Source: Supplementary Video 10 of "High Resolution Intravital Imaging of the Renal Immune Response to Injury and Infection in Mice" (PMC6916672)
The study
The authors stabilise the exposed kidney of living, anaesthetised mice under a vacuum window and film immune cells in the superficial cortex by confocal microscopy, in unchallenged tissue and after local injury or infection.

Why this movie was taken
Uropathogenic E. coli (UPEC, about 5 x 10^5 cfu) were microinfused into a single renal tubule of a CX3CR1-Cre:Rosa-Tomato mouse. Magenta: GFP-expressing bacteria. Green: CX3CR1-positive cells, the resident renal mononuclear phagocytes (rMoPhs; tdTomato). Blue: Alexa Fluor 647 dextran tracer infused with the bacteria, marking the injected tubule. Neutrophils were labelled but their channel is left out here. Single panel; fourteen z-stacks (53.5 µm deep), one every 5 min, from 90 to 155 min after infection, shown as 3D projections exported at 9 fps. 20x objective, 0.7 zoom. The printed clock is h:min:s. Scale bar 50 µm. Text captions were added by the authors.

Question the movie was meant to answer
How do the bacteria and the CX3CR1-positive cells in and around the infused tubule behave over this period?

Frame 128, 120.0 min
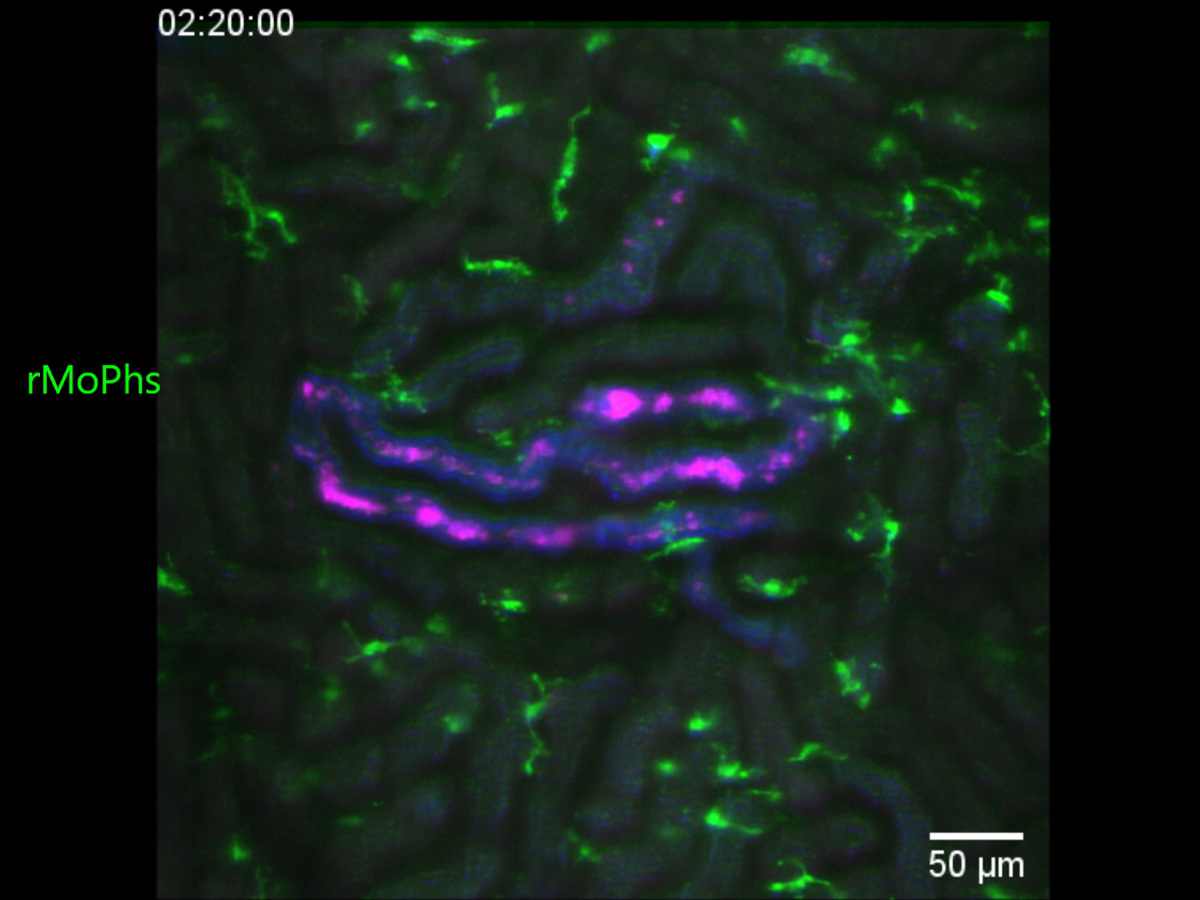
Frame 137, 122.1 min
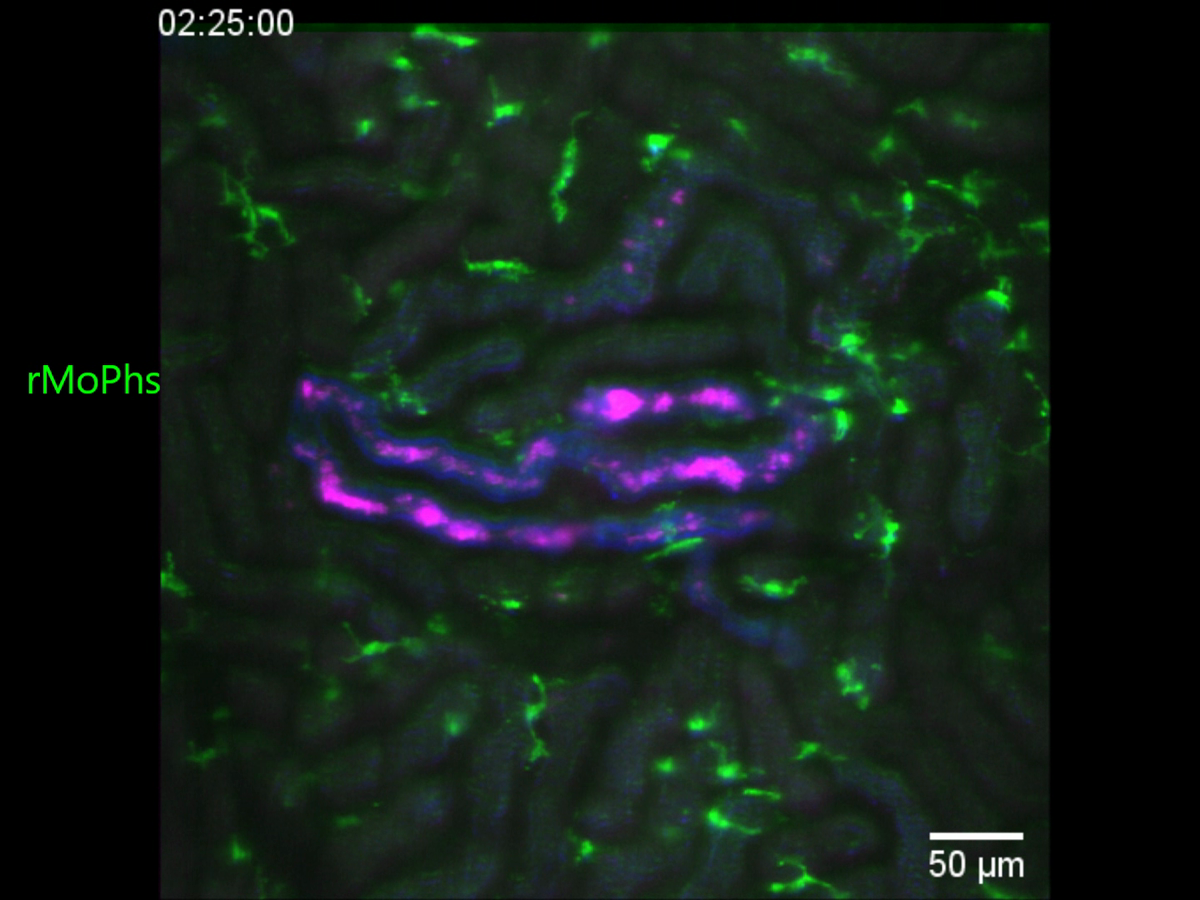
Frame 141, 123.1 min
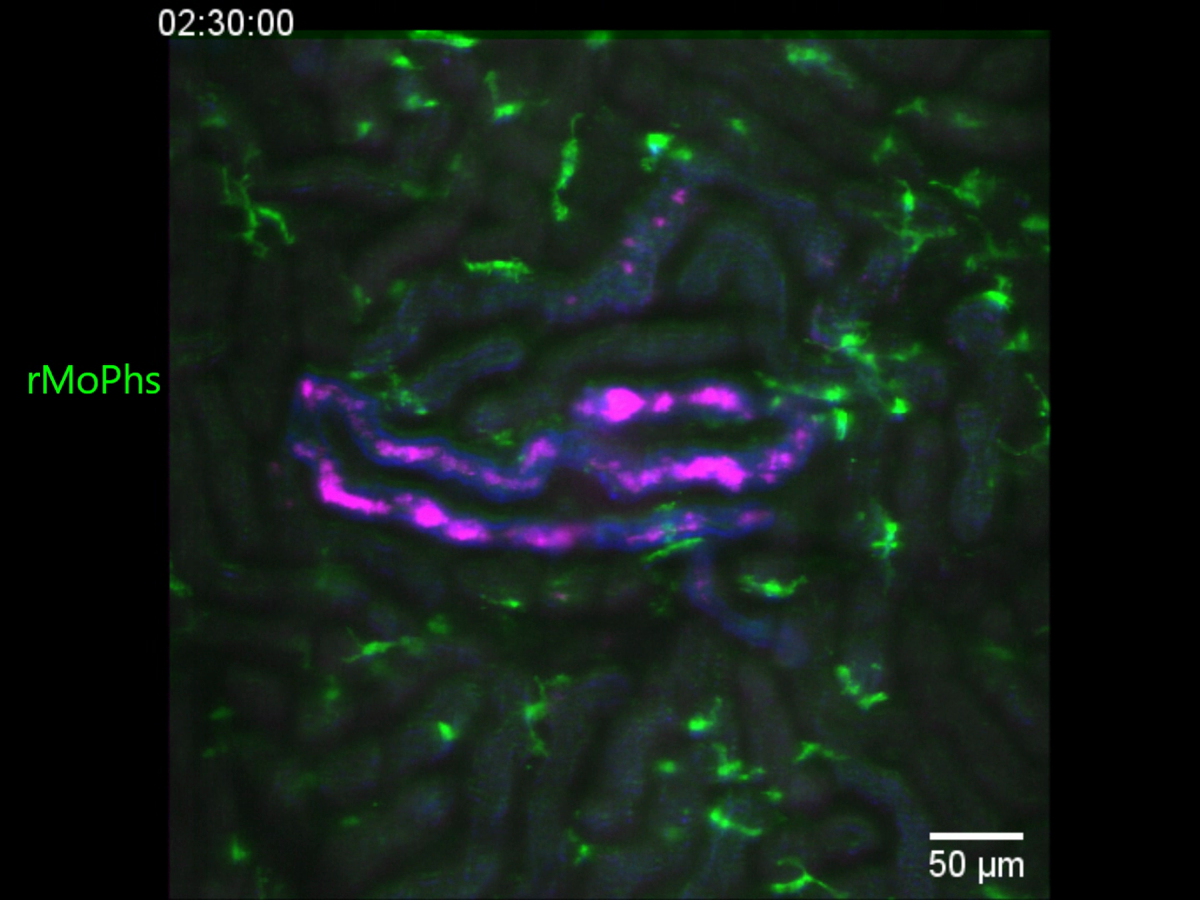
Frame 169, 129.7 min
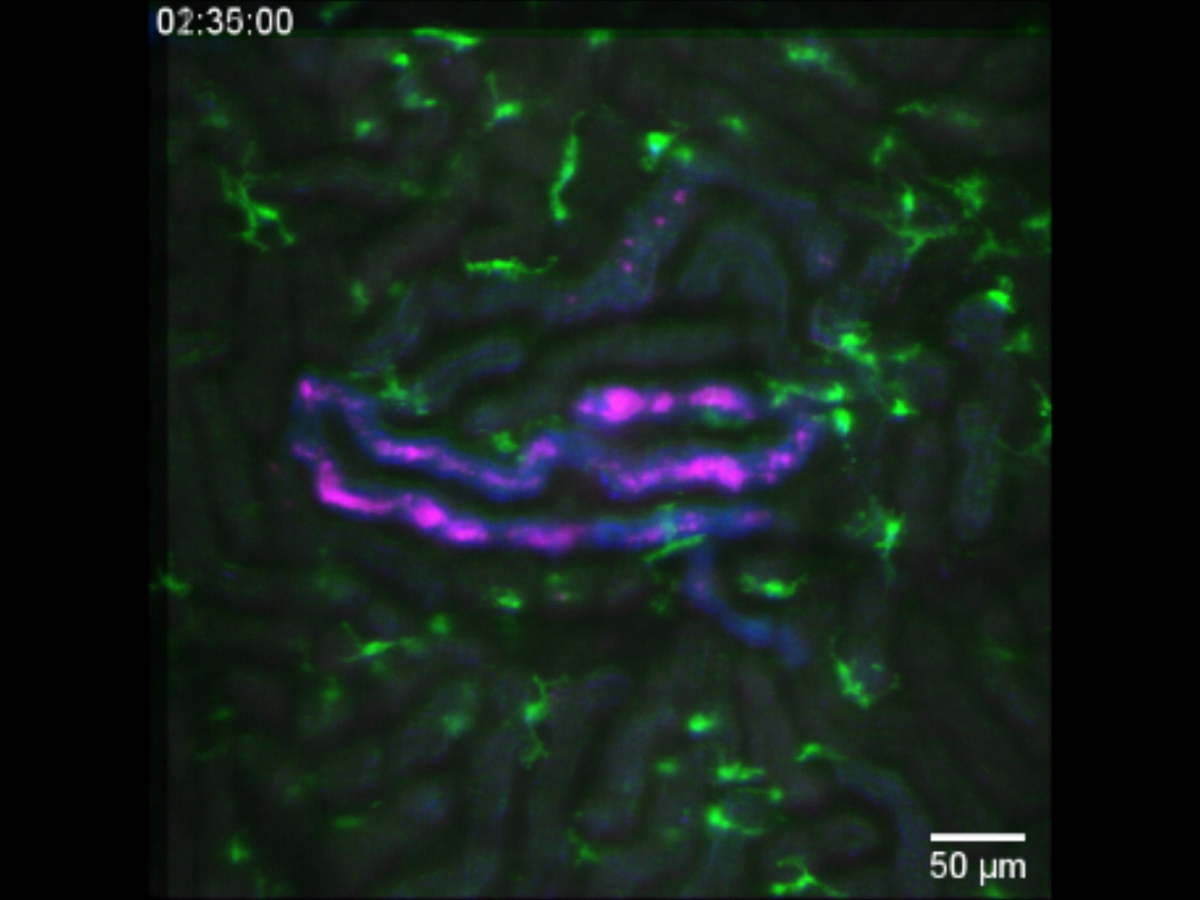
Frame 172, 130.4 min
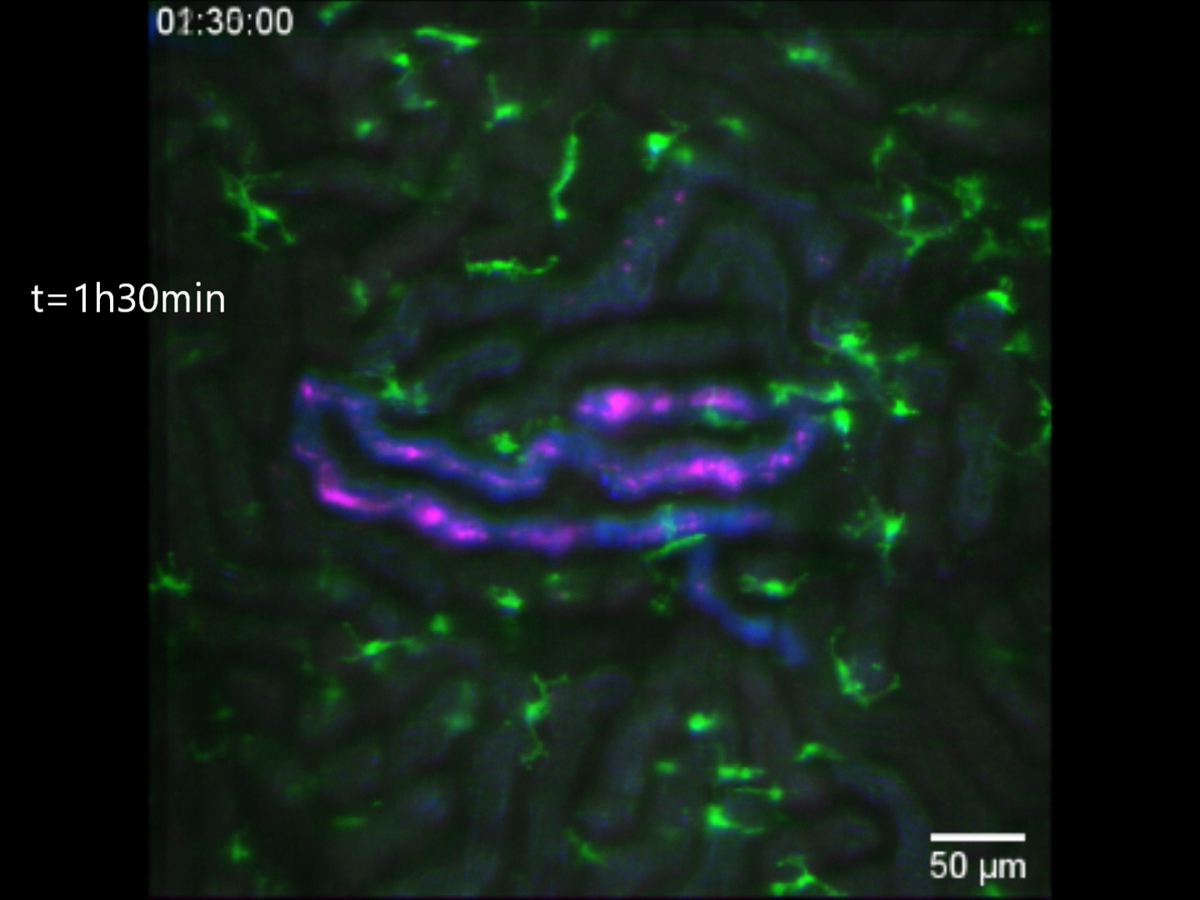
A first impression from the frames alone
Two separated phagocytes beside the nephron fragment in the same five-minute step. Seen: both cells are whole or nearly so at 2:15 and become small pieces at 2:20. They stay broken and dim further to 2:35, while distant cells keep their signal through that step. Because they lie at different sites, the shared timing suggests a common trigger rather than two unrelated retractions. Inference: candidates are a neutrophil wave, a released toxin or lytic death, or a local tissue shift along the nephron. The companion recording described in the notes shows neutrophils on the lower cell from 2:10, before it breaks, but this is known for one cell only. A coincidence of two cells is weak statistics.

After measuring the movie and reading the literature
Two kidney phagocytes shatter beside an infected tubule
In one mouse, 2 of 45 measurable resident immune cells, both beside a kidney tubule filled with growing E. coli, broke into beads in the same five-minute step and had not recovered 40 minutes later; what broke them is untested.

What is missing comes first: no death dye, no raw stacks, no depletion, no sham phagocyte movie and no second infected mouse. The break-up is seen; death, its cause and a common trigger are not tested.

The authors wrote that the phagocyte network 'remains stable'. Two cells beside the infected tubule do not. Until 2:15 the cell at the upper bend and the cell below the lower limb have compact bodies; at 2:20 both are beads around a shrinking remnant. Between 2:00 and 2:35 the largest piece falls from 645 to 110 px and from 556 to 144 px. These are 2 of 45 scorable cells. I set the rule after seeing them, but no other cell joins in any of the 18 settings that require two or more new beads; looser rules add up to three. The rule finds 0 of 76 cells after sterile injury and 0 of 25 in unchallenged kidney, with other labels. Figure 7B still shows only dots at 180 min.

A depth artefact is unlikely but not excluded. Local tissue brightness and sharpness do not jump at 2:20. Yet two dim neighbours of the lower cell fade, and tissue texture there drifts with 1-2 px shifts.

Video 9, the same recording with neutrophils, supplies the second cell that the first reader lacked. At the lower cell a cluster gathers from 2:10 and stays. At the upper cell none is near at 2:15 and one is beside it at 2:20. This is weak evidence: 16 of 55 cells have contact at 2:20, so two of two would occur by chance about 8% of the time (from counts). Only 2 of 32 cells ever contacted broke up, and cells visited seven to nine times stayed whole. The antibody clone may also mark monocytes.

Closeness to the bacteria is not enough either: cells 3 and 13 µm away survive, although 5 of 12 near cells lose over half their area against 3 of 43 far ones (the five include the two index cells). Toxin killing is known in culture (PMC5989160) and remains open here. The shared five-minute step has a chance of roughly one in nine to thirteen, so I do not claim one trigger.

The paper does not report the event in the passages read. Figure 7 contains it unremarked; Figure 8 shows another field. What is left as new is one recording of resident kidney phagocytes breaking up beside an infected tubule. Raw stacks at both depths would settle the depth question.

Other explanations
1. Toxin or inflammasome death near the bacteria (30%). For: both lie within 25 µm of the tubule. 5 of 12 cells within 25 µm end below half their early area against 3 of 43 farther away (counted), though the near five include both chosen cells; without them it is 3 of 10 against 3 of 43, and those three fade without beading. UPEC CFT073 kills mouse and human macrophages in culture through HlyA. Against: 774,585 at 13 µm and 840,420 at 3 µm stay whole; the lower cell's neutrophil cluster precedes its break. Strain toxin status not checked.
2. Shared timing is coincidence (75%). Two events land in the same step by chance about once in 9 to 13 (inference), more often if risk rises late. Testing needs more events.
3. Local depth or tissue shift, or shading by the filling tubule (12%). For: dim neighbours 553,578 and 440,623 fade over 2:10-2:20; lower-site texture drifts and shifts 1-2 px; correction steps continue. Against: sharp new beads, no jump in local brightness or sharpness, dots at 180 min. Raw stacks would decide.
4. Withdrawal, dendrite remodelling, or dismantling by neutrophils without prior death (about 13%). Projection overlap cannot separate contact from engulfment.
5. Cyan hiding green: excluded; Video 10 omits that channel and shows the beads.
6. Phototoxicity (5%): exposure is field-wide, beading is in 2 of 45.
The 'neutrophil' label is clone RB6-8C5, which also binds Ly6C on monocytes (established knowledge), so some cyan cells may be monocytes.
Rivals 1 and 2 concern cause and timing and overlap with the best reading.

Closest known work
Nearest opened: PMC5989160: UPEC HlyA kills human macrophages in culture and, by its summary of earlier work, mouse macrophages via NLRP3. Same: UPEC and macrophage death. New here: single resident cells breaking up in an intact infected kidney with the time and neutrophil positions known; toxin involvement is not shown.
PMC7660907 (opened): intravital neutrophil swarms and dermal resident macrophages; there macrophages engulf dying neutrophils, the reverse.
PMC3365896 (search result only): lymph node subcapsular sinus macrophages fragment and lymphocytes carry the blebs; same kind of fragmentation, other organ, largely cell suspensions.
PMC4810136 (search result only): macrophage-neutrophil crosstalk in urinary infection; abstract has no resident-cell death.
Chtanova 2008 (swarms and loss of lymph node macrophages) is from memory and could not be opened: a lead only. Macrophage cloaking of microlesions (Uderhardt 2019) was seen only as a reference in PMC8648768.

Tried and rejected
Brightness-step screen of 55 cells: 2:20 is not a distinct step (8 cells below the -0.25 log threshold, 1-7 at other steps), and motile or fading cells dominate. Loss of over half the largest piece: 11 cells at many times, so not specific. Inner-loop cell 503,440 shrinks gradually from 1:45, before its first neutrophil at 1:55, without obvious beads; it passes only the loosest rule. Cell 713,418 fades from 1:50 without beading. First beading rule missed both known cases. Contact amount against loss: no clear relation. Video 11 as a replicate: rejected for neutrophil colour in green.

